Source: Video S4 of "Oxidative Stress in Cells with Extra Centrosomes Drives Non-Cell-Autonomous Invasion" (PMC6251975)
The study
The authors ask whether human cells carrying extra centrosomes affect neighbouring cells that do not. Donor MCF10A.PLK4 mammary epithelial cells are given doxycycline (DOX), which transiently induces PLK4 and so produces extra centrosomes. The DOX is washed off, and the serum-free medium the donors then condition is collected, filtered and added to other cells.

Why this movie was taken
It shows recipient MCF10A cells, non-transformed human mammary epithelial cells, grown as acini in a 3D Matrigel and collagen-I gel and treated with medium from +DOX donors. A companion movie uses medium from donors with normal centrosome number. Single panel, phase contrast, no fluorescent marker, 20× objective, at day 4, one image every 10 min over 24 h. No clock or scale bar is visible in the frames supplied.

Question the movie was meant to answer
How do the acini look and behave over time in this conditioned medium?

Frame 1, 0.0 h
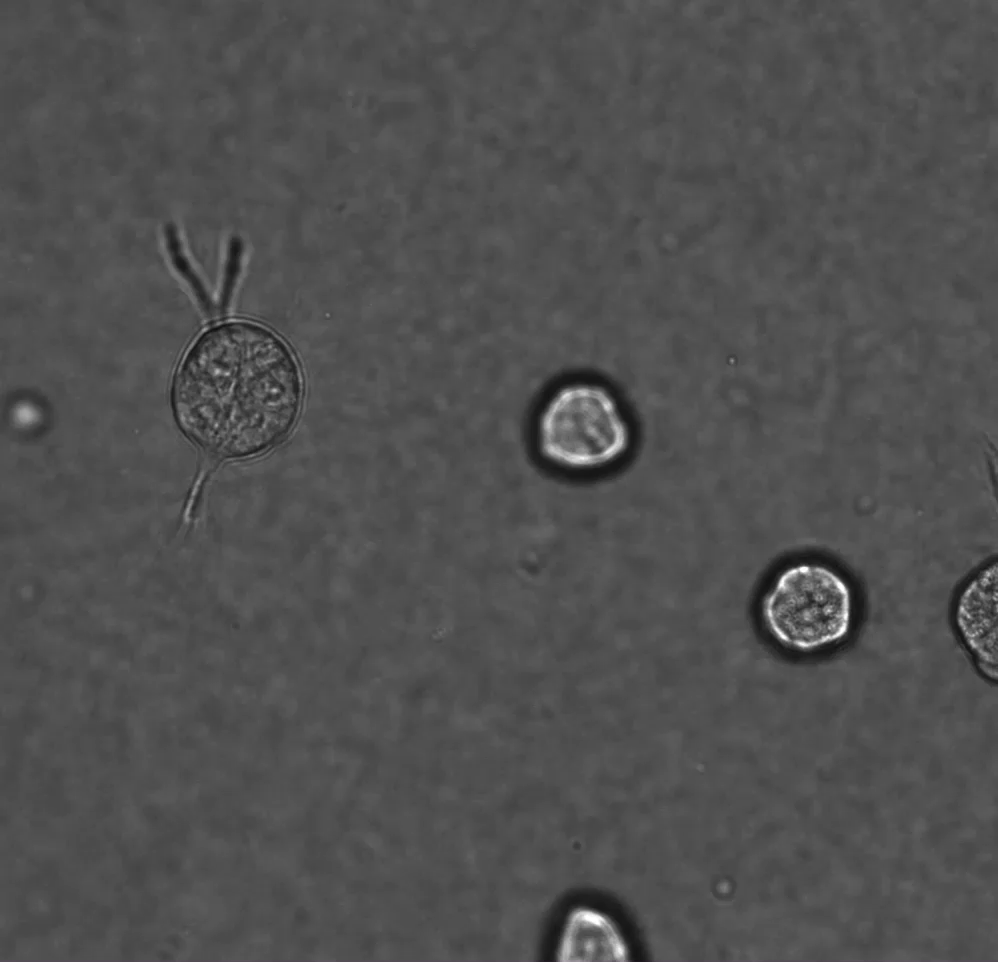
Each rounded body is an acinus, a cluster of MCF10A mammary epithelial cells, probably grown from one or a few founders. In other 3D work, these cells adhere through E-cadherin, grip laminin in the matrix with integrins and assemble a basement membrane. Later they stop dividing and hollow out a lumen, so at day 4 an acinus is usually still solid. A smooth outline reflects cohesive cells contained by their junctions and matrix. To invade, cells must extend actin-rich protrusions and push through or degrade the gel. The experiment asks whether factors released by donors with extra centrosomes can trigger this in recipients that were not themselves induced to make them.

The acini are already in different states. Two near the centre are compact and smooth, with no visible outgrowth. A larger one has sent two diverging processes from one pole and a third from the opposite pole, while its body remains round, so invasion is focal and the cluster has not dispersed. Two more are cut off by the field: one at the side edge, next to the compact pair, seems to have a process beside it; one at the lower edge shows none. Each process could be an extension of one cell or a short strand of cells; unlabelled contrast cannot decide. Since the outgrowth predates filming, this frame alone cannot attribute it to the medium.

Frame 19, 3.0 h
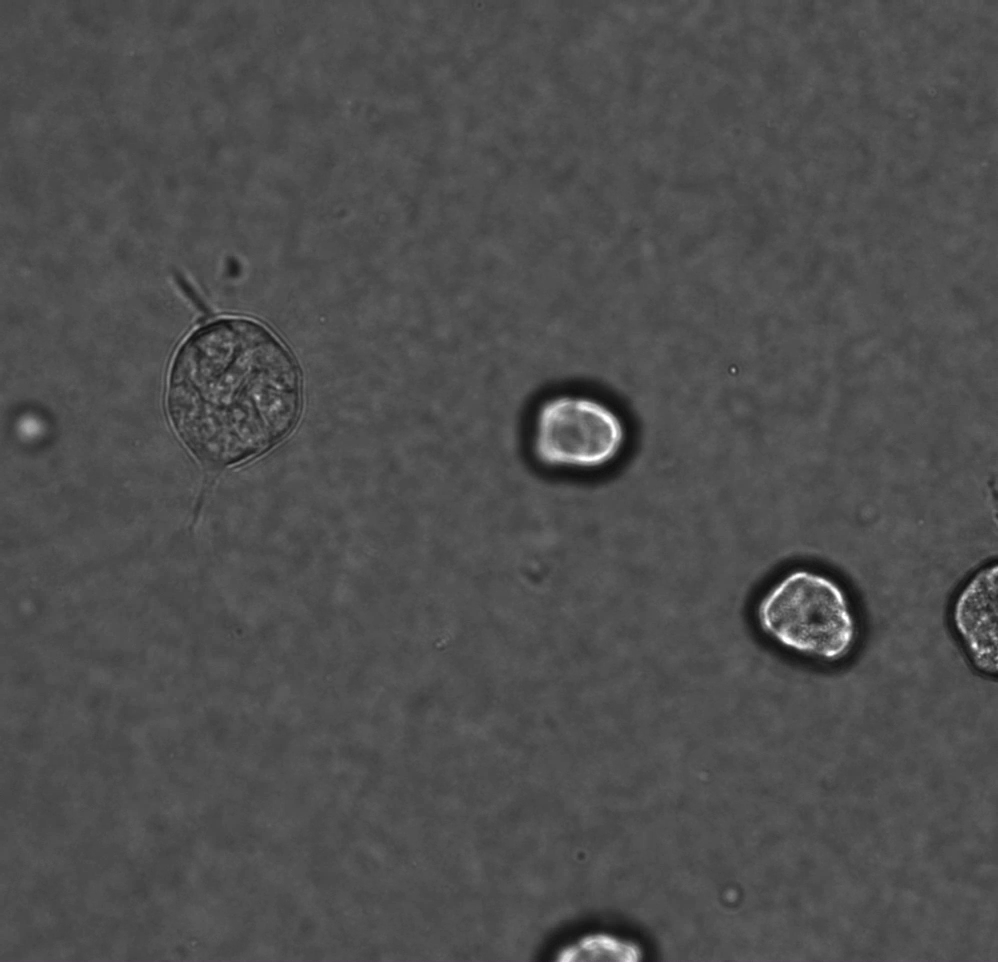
The large acinus is remodelling its protrusions rather than steadily invading. Near the upper pole, one process shows an extra branch or neighbour by 1.5 h. All then shorten, and by 3 h only a short process and a separate dark spot remain. The spot could be a tip whose connection has left focus, or a fragment left behind. At the opposite pole, the process fades within half an hour and is visible again as a thinner extension by 1.5–2 h, while the body there draws into a taper. Such rapid turnover favours protrusions of individual cells, probably built by actin assembly and pulled back by actomyosin when adhesion to the gel fails, over established multicellular strands, although movement through focus could contribute.

The body stays cohesive as its internal texture changes, suggesting that cells shift within it. The two compact acini become more angular, with shallow bulges that move, but send out no processes: probably surface contractility or cell rearrangement without invasion.

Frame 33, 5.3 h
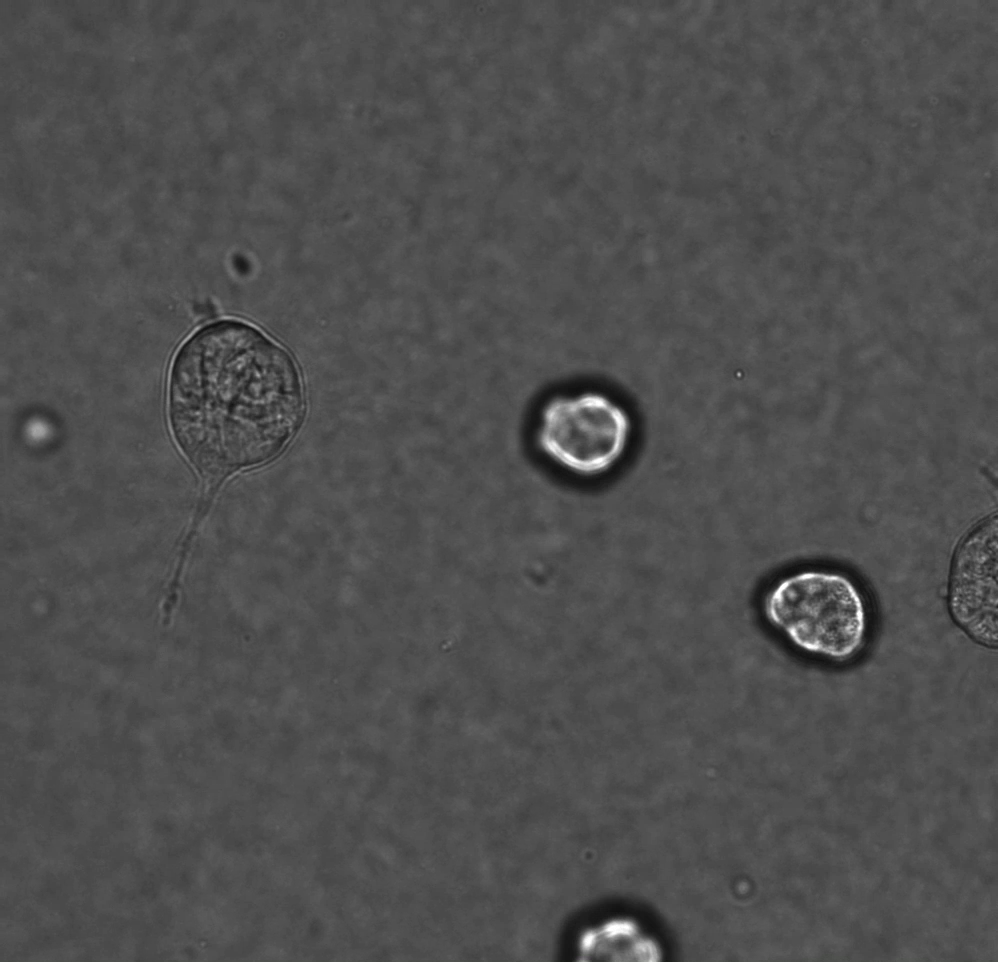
The large acinus is shifting its invasion to one pole. Its upper processes extend once more around 3.3 h, appear as a pair by 3.8 h, then shrink to stubs by 4.5 h. The opposite process thickens from about 4.2 h and by 5.3 h is longer than the body is wide, with a beaded tip and a broad tapered base. This sustained growth probably reflects firmer integrin grip on the gel, with traction drawing the body into the taper. It could be one elongated cell or the start of a strand; no cell has visibly left. The dark spot stays put as the processes beside it withdraw, so it is probably not their tip.

The acinus at the side edge extends a process and fine spikes while losing its bright rim, perhaps because it flattens, though focus could contribute. The lower edge acinus shows no process. The two compact acini become lobed, and the central one raises and withdraws a blunt bulge: contractile or rearranging surfaces, still without invasion. Acini in the same medium thus respond unequally.

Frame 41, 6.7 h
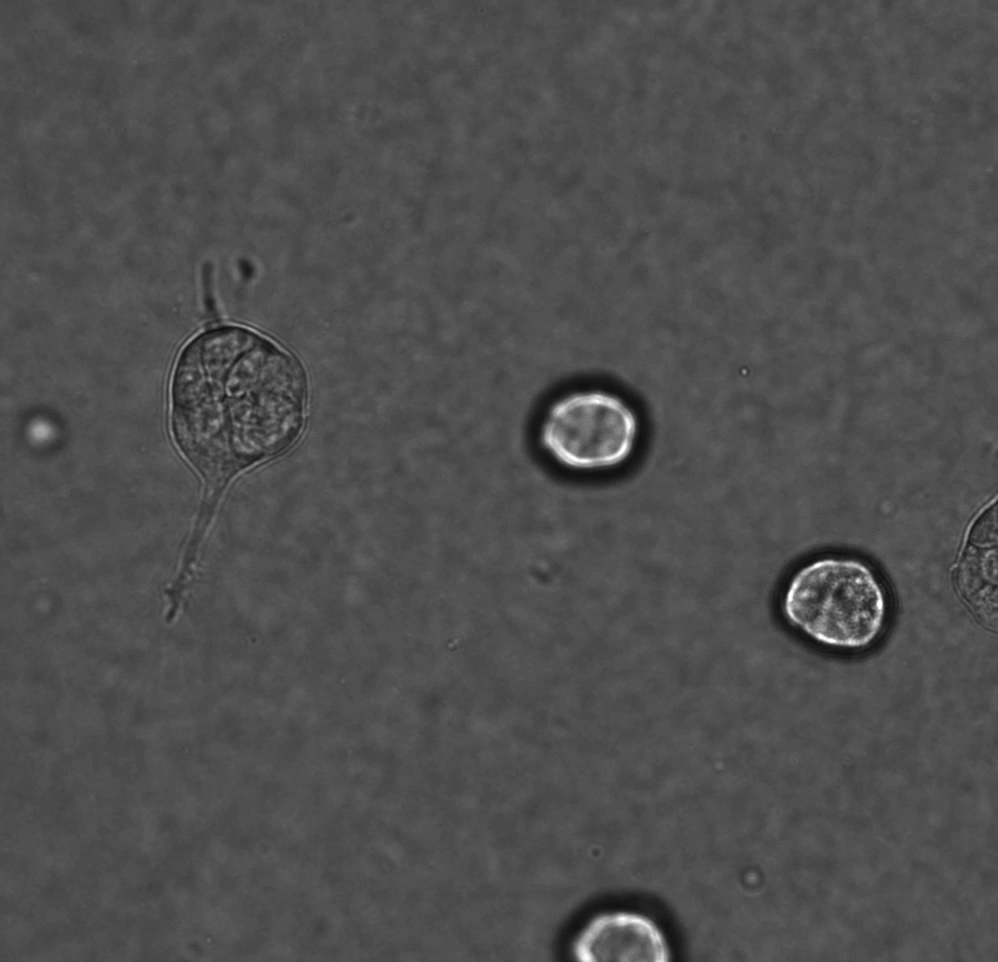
The large acinus is probing the gel from both poles again, so the shift to one pole described at 5.3 h was temporary. Its lower process lengthens slightly until about 6.0 h, then draws back while its shaft broadens and its tip becomes ragged. The tip has probably lost some grip on the matrix and is being pulled in by actomyosin while putting out small new protrusions, though cytoplasm or a cell body moving into the shaft could also thicken it. From 6.2 h the upper stub regrows into a slender process, with no cell visibly leaving. The dark spot remains separate beside it. Clearer internal boundaries suggest cells rearranging within a cohesive body, although focus could sharpen them.

The side-edge acinus's process is lost from view by about 6.5 h, but the acinus is itself sliding out of the field, so withdrawal cannot be claimed. The compact acini smooth their lobes and round up, probably as cortical and junctional tension evens out their surfaces. Their earlier bulges therefore did not lead to invasion.

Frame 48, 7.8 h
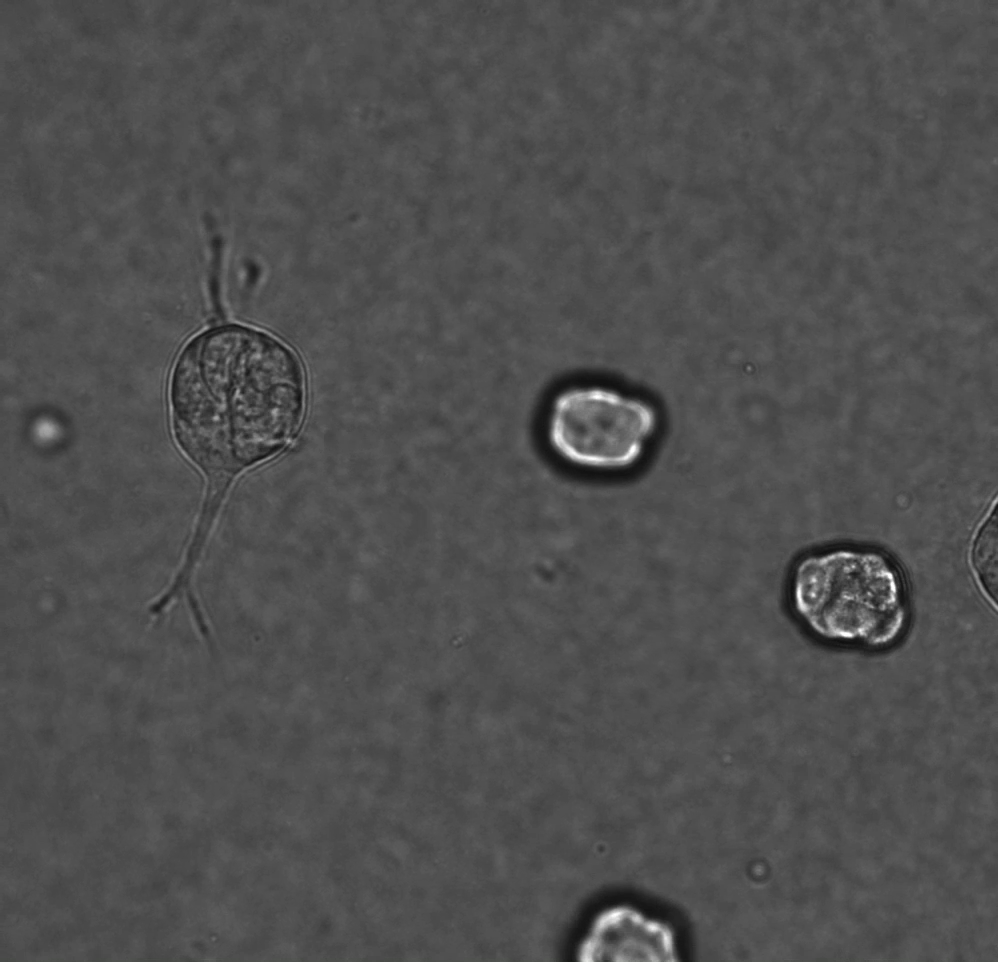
The large acinus is branching at its leading tip. From the ragged end, short spikes spread by 7.0 h, become a fork by 7.3 h and lengthen into two arms by 7.8 h, while the shaft stays in place. The raggedness at 6.7 h therefore led to branching rather than continued withdrawal. Probably two actin-rich fronts now compete for integrin grip on the gel, a way for a cell to sample directions; two leading cells remain possible. The upper process also roughly doubles in length, mostly after 7.0 h, so both poles advance together. The dark spot now has a faint tail toward the body, reopening the possibility that it tips a mostly out-of-focus process.

The compact acini lose their smoothness again. The central one keeps a blunt bulge from 7.3 h; its neighbour raises a small lobe that is gone by 7.7 h, then another elsewhere, as internal cell outlines sharpen. Such cycling suggests bouts of cortical contractility or cell rearrangement, still without invasion.

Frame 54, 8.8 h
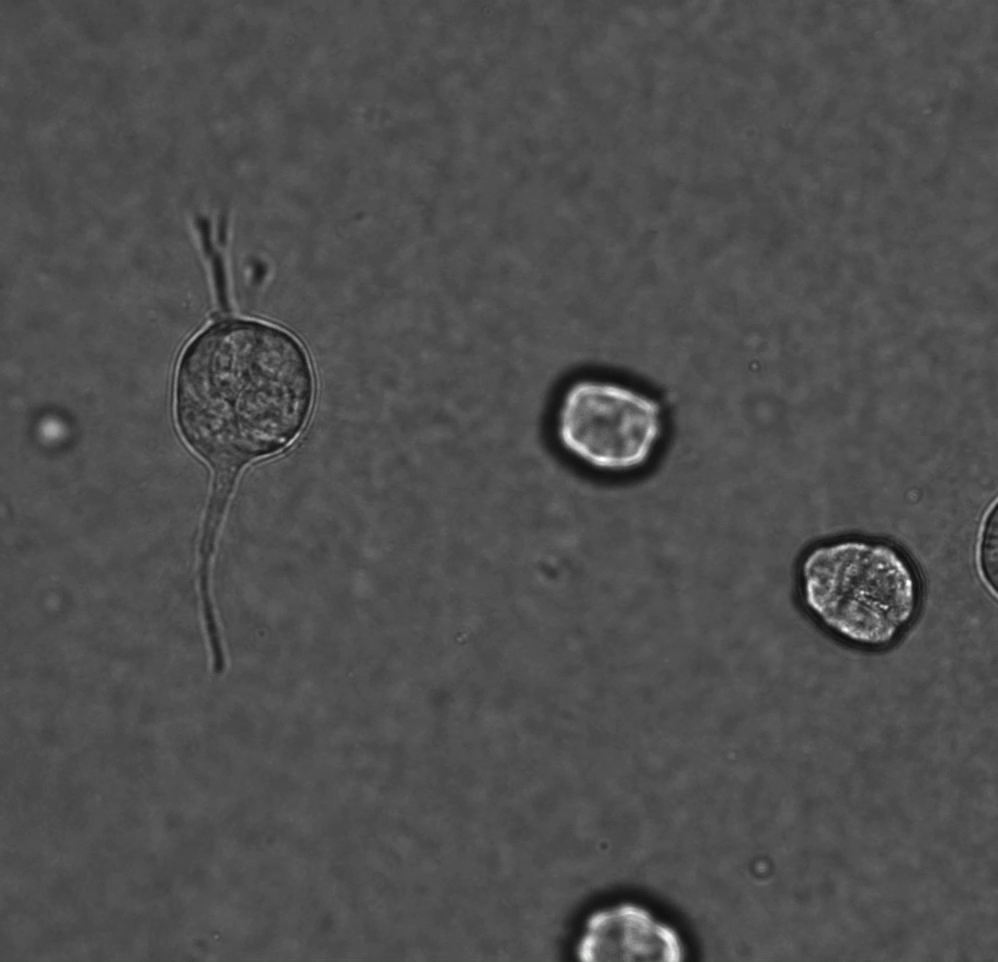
The large acinus has settled the competition at its lower tip: one arm wins, and the direction of invasion turns. The arm nearer the shaft's old line shrinks from about 8.0 h and is gone by 8.5 h, while the arm splayed to the other side thickens and advances modestly, and the shaft swings and straightens toward it. This fits the earlier idea of two fronts competing for grip: the losing front probably detached and was pulled in, its actin and membrane perhaps reused, while tension through the surviving adhesion realigned the shaft. Such easy merging back into one process favours a branched single cell over two leaders, without proving it. The upper process now forks in turn, its second arm visible from 8.3 h. The body stays cohesive, though its internal boundaries blur, through rearrangement or focus.

The central compact acinus draws its bulge into a short point by 8.2 h, then withdraws most of it by 8.7 h. Its neighbour's lobe swells until 8.2 h, becomes notched at 8.3 h and merges back by 8.8 h, probably by renewed cortical contraction. Neither acinus sustains an outgrowth.

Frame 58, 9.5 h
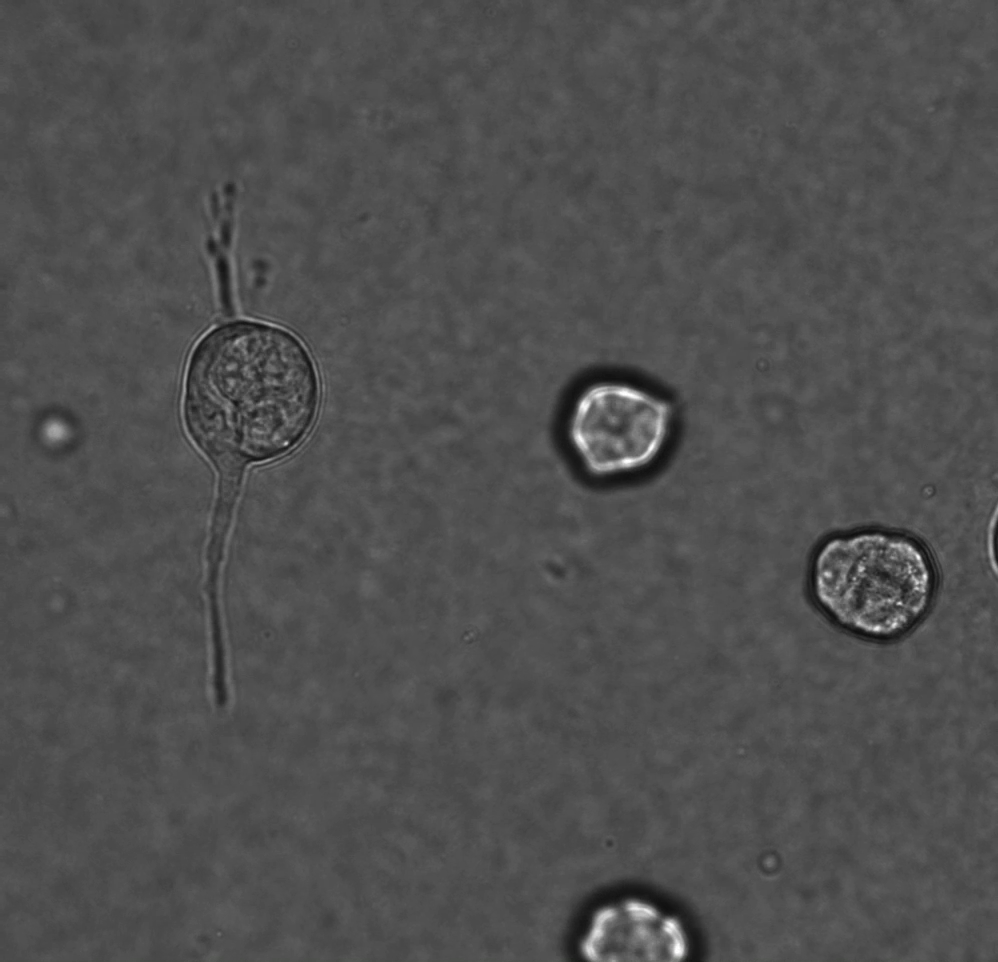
The large acinus now advances from both poles, with its lower process showing what winning the earlier competition achieved. Its single tip pushes on from about 9.0 h and the process gains roughly a seventh of its length by 9.5 h, while the shaft straightens further. Actin-driven extension at the tip, with pull through its adhesions, probably does both. The upper process gains more in proportion. Both its arms persist and become beaded from 9.3 h, perhaps as membrane or cytoplasm gathers in swellings along thin extensions, though uneven focus could mimic this.

Internal boundaries reappear, including a cleft running toward the lower taper, so cells may be rearranging there, yet the body stays cohesive and none leaves. The dark spot shrinks into two specks, which favours a breaking fragment, but a withdrawing out-of-focus tip remains possible.

The central compact acinus keeps its point and sharpens a second corner by 9.2 h. A bead beyond the point appears only at 9.3 h, perhaps a brief bleb or thin tip. Its neighbour rounds up, still without invasion.

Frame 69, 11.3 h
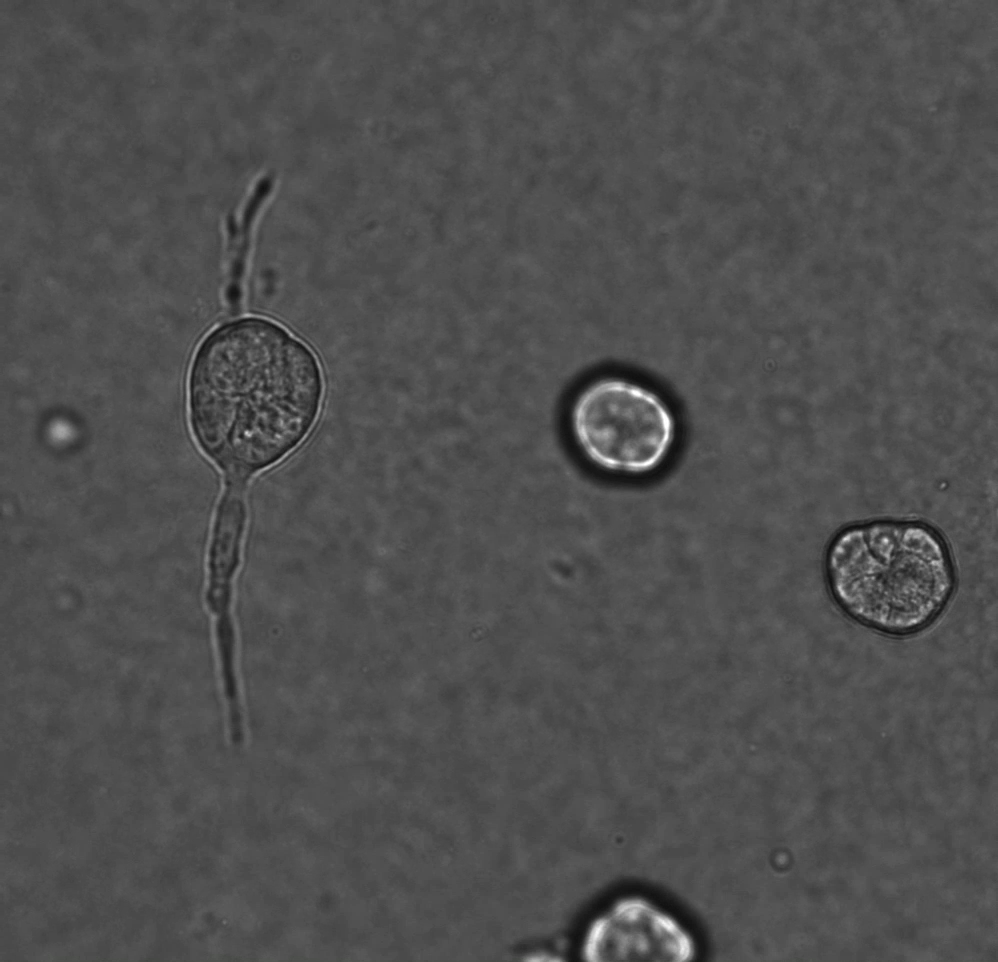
The large acinus may be starting to feed a cell into its lower process. The tip advances unevenly until 11.0 h. From about 10.7 h the shaft nearest the body swells into a granular spindle with a narrow neck behind it and a slender extension ahead, and by 11.3 h the tip has drawn back slightly. Probably a cell body, perhaps with its nucleus, is being pulled along an anchored protrusion by actomyosin, with the rear still attached; cytoplasm bulging into the shaft remains possible. If a cell body is moving, the process is becoming a track for invasion rather than only a probe. The main body tapers toward it, consistent with traction, and stays cohesive. The upper process resolves its fork, as one arm lengthens at an angle and the other remains a short side branch.

The central compact acinus loses its corners and rounds up. In its neighbour, cell outlines sharpen and a small rounded profile appears at the margin from 10.3 h, then extends inward: rearrangement, or a rounded dividing or dying cell. Neither invades.

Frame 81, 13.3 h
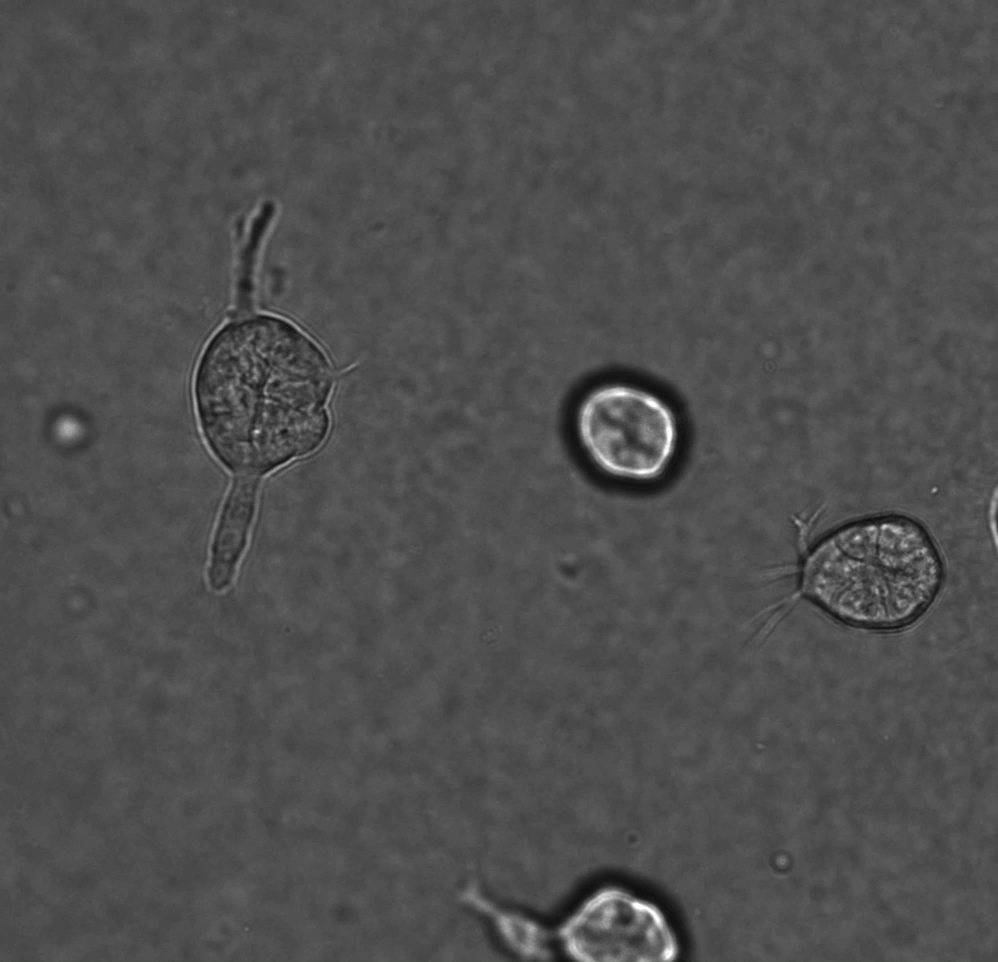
The acinus beside the central one, compact until now, breaks symmetry and starts to probe the gel, so the earlier grouping of both compact acini as non-invasive no longer holds. Faint spikes appear on one side by 11.7 h and lengthen into a fan by 13.3 h, while the body tapers toward them. Probably actin-rich filopodia grip the matrix and cells pull against it; some lines could be collagen fibres drawn taut. Its movement supports the pull. Until about 11.3 h this acinus and a gel speck beside it had drifted the opposite way by the same distance, so it was being carried. From about 12 h both turn back toward the spikes, the acinus going about twice as far as the speck. Without the companion movie the onset cannot be credited to the medium.

The large acinus withdraws its lower process's slender extension by 12.7 h, leaving the granular spindle as a blunt stub. The spindle's persistence suits a cell body held outside, but it has not advanced. The upper process peaks near 11.7 h, then shortens. A lobe and, from 12.7 h, a fine spike form on the flank, so protrusion is no longer confined to the poles.

The lower-edge acinus (the edge acinus below, since the side-edge one has almost left view) extends a process with a swollen base, perhaps an emerging cell. The central acinus stays rounded.

